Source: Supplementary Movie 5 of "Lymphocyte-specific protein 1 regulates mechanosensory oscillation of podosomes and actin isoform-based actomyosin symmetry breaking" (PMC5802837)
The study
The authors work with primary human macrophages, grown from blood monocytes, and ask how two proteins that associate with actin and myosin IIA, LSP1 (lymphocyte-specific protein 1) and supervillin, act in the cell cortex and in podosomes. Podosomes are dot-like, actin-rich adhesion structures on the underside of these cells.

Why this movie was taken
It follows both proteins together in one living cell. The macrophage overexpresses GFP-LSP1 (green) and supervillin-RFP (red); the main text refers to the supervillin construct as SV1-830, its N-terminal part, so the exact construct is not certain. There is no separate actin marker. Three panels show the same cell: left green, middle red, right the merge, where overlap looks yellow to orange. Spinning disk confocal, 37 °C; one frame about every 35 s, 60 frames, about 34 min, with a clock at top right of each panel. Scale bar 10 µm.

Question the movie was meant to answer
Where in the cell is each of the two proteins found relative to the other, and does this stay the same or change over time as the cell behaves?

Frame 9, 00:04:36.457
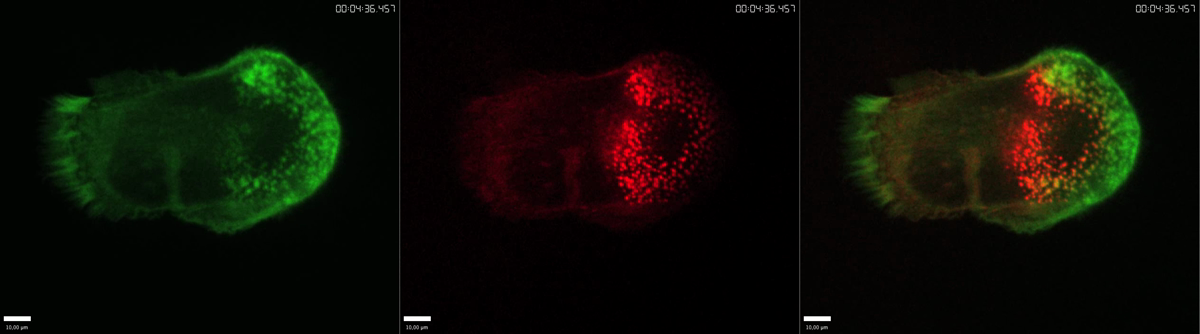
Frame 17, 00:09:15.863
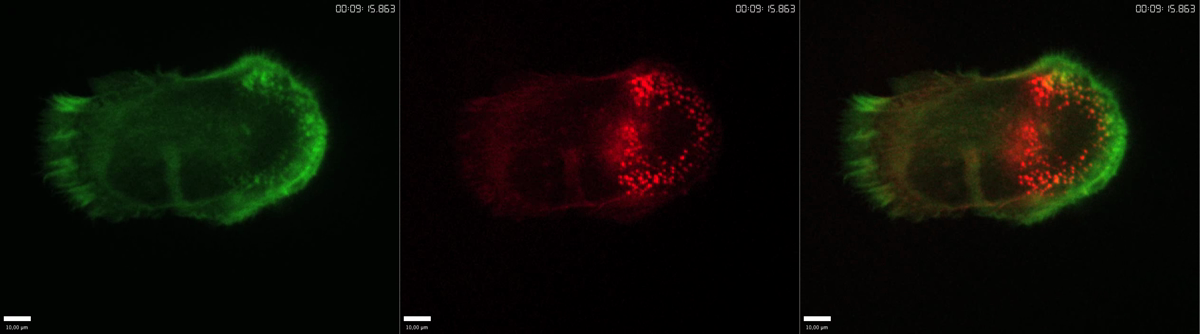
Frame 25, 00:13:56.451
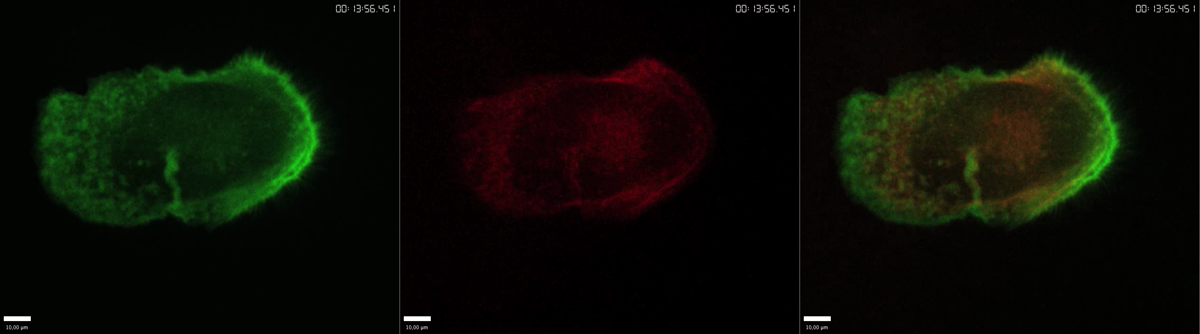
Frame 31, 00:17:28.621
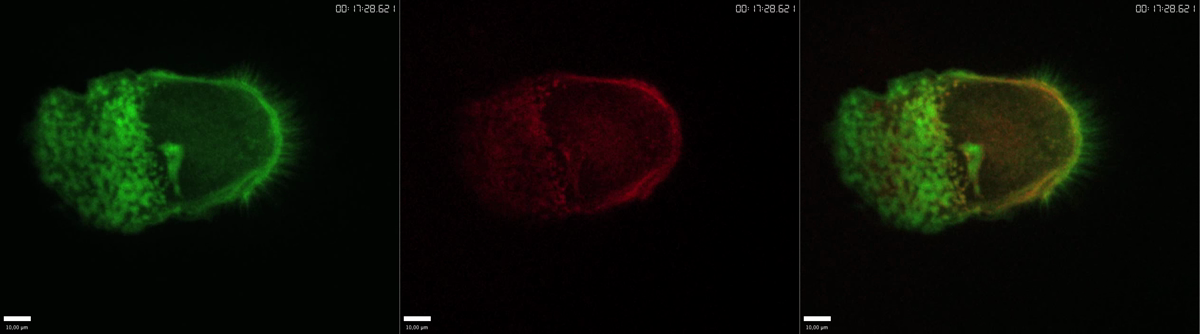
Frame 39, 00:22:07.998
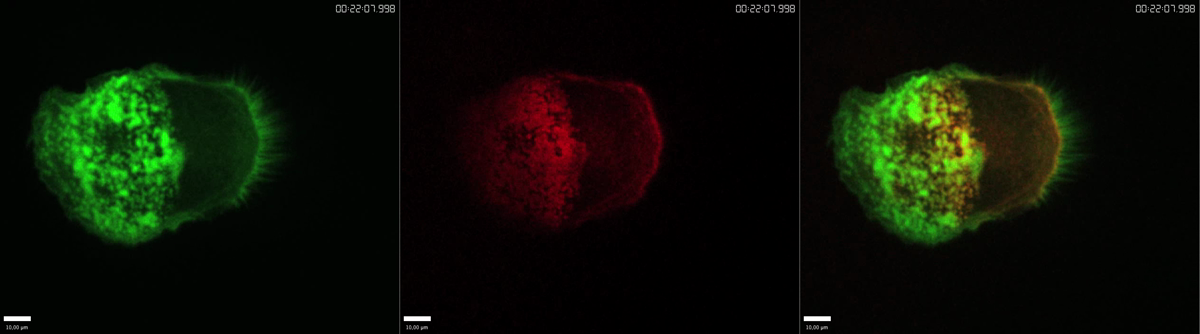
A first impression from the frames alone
Both poles appear to switch state almost together, suggesting a cell-wide signal. In the frames, podosome loss is gradual until about 12:12. By 13:22 the remaining supervillin-rich dots have gone, the LSP1 bundles at the opposite end have given way to mottling, and the strand has become thin, wavy and richer in LSP1. These sites lie tens of micrometres apart and change within about two frames. Fast retraction and discrete new podosomes follow. Inference: a global contractility, calcium or GTPase switch, or a mechanical signal, may couple the poles, or release of shared podosome components may trigger assembly at the other end. A small focus shift could add to the synchrony, but would not explain the lasting reversal that follows.

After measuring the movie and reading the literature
Both macrophage ends reorganise together during one reversal
In the one reversing macrophage filmed, the last adhesion dots at the old front collapse within about one to two minutes of the far end losing its bundles and spreading faster, and the old front pulls back fast only about three minutes later; what links the two ends was not tested.

What cannot be said comes first: this is one event in one overexpressing cell, no other movie opened repeats it (0 of 3), and no tension, myosin, GTPase or calcium signal was recorded. Cause is untested.

A large macrophage carrying GFP-LSP1 and supervillin-RFP reverses direction. The first reader saw both ends change almost together near 12-13 min. That is in the pixels. At the old front, supervillin-rich podosomes are lost slowly for about ten minutes, then collapse: 56, 45, 24, 6, 2 dots in frames 20-24, knee 19.6 (18.8-20.6). At the far end, oriented LSP1 bundles hold through frame 21 and fade over the next two frames; spreading speeds up about eightfold, knee 20.4 (20.1-20.7). Frame-to-frame change jumps in the same frame at both ends, and the pictures agree. The regions lie about 69 µm apart.

Several results limit this. Fast retraction of the old rim starts at frame 25.5, about three minutes later, and discrete far-end podosomes rise from frame 27, so this is a sequence, not one switch. Both ends were already drifting: the old front withdrawing, the far end creeping outward and gaining LSP1 texture. Other regional knees spread from 19.0 to 23.9, and tile onsets leave room for the old pole to lead by a frame or two. The strand brightened and narrowed, but its waviness was not confirmed at those frames.

A focus step is unlikely: edges stay sharp in frames 19-23 and the rim moves under a pixel. Right-edge sharpness does fall afterwards, as filopodia appear there. Without a z-stack a small contribution remains possible.

Mechanical coupling is my best guess, by analogy with other cells. Separate local thresholds on a slow reversal remain a serious rival. Hand-over of podosome material is weakly supported: in LSP1-knockdown Movie 3, two-frame changes of neighbouring clusters are anticorrelated (r = -0.32), but one-frame counts are not (r = -0.01), the largest losses had small gains, and totals fell.

The paper says only that the zones are rapidly re-established in a cell changing direction. Figures 2, 7, 9 and 10 do not show this cell; Supplementary Fig. 8, which does, was not supplied. The nearest opened paper shows multi-step neutrophil-like reversals with coupled edges. What is left is a timed podosome example in one macrophage: real, modest, a new case of a known kind.

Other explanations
(1) Separate local thresholds on a slow, smooth reversal, or coincidence (about 22%). For: pre-trends at both ends, spread of regional knees, n = 1. Against: sharp knees close together and a same-frame jump in change.
(2) Cell-wide diffusible signal, calcium or GTPase, or an outside stimulus (about 15%). For: same-frame change at both ends. Against: gradual podosome loss for 10 min before, rim retraction 3 min later. Untestable here.
(3) Release of shared podosome components (about 12%). For: in Movie 3 two-frame changes of the two clusters are anticorrelated, r = -0.32, circular-shift fraction about 0.02 (r = -0.27 and -0.39 with the divide moved), and count levels r = -0.73. Against: one-frame count changes r = -0.01; the largest losses had small gains (-181 with +30, -177 with +29, -146 with +4); total fell 453 to 260 in frames 40-43; podosomes may cross the divide; clusters are adjacent. In the main movie bundle loss and spreading precede new discrete podosomes by about 4-6 frames.
(4) Focus, shift or display artefact (about 6%). For: no z-stack; right-edge sharpness falls after frame 23. Against: that fall is local, starts after the far-end change, coincides with filopodia; small shifts, steady background, change over 3-4 frames, lasting reversal.

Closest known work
Nearest opened: PMC8595366 (passages). Same: neutrophil-like cells reverse in ordered steps, consistent with mechanical coupling of the two edges. Differs: optogenetic stimulus, channels, no podosomes, and the new front leads while the old front responds later; here the far end does not clearly lead. Left as new: only the timing of podosome collapse against far-end bundle loss and rim retraction, in one macrophage.
PMC13279283 (passages opened): Rac protrusion raises tension and activates Rho at the opposite side; Rho contractility promotes distal Rac. Same: long-range coupling. Differs: optogenetic, no podosomes or LSP1/supervillin.
PMC5802837 (source, passages opened): same movie, zones rapidly re-form; no order or synchrony in passages seen.
PMC7153896 (passages opened): microlane cells depolarise, then repolarise at the other end after a delay, about 100 min. Slower and confined.
Abstracts only: PMC7380942 (RhoGTPase waves); PMC10202956 and PMC5062568 (collective podosome dynamics within clusters).

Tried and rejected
Focus or shift step as main cause: disfavoured, not excluded. Rim retraction as trigger: comes about 5 frames later. Travelling front: tile map too noisy at 35 s to decide. Conserved podosome pool in Movie 3: totals do not support it, one-frame changes uncorrelated. First right-edge measure read the panel separator (399 px in every frame); redone. Waviness measure did not confirm the visual impression at frames 22-27. Literature searches returned no timed macrophage reversal; they cover titles and abstracts of open papers only, so absence is weak evidence.

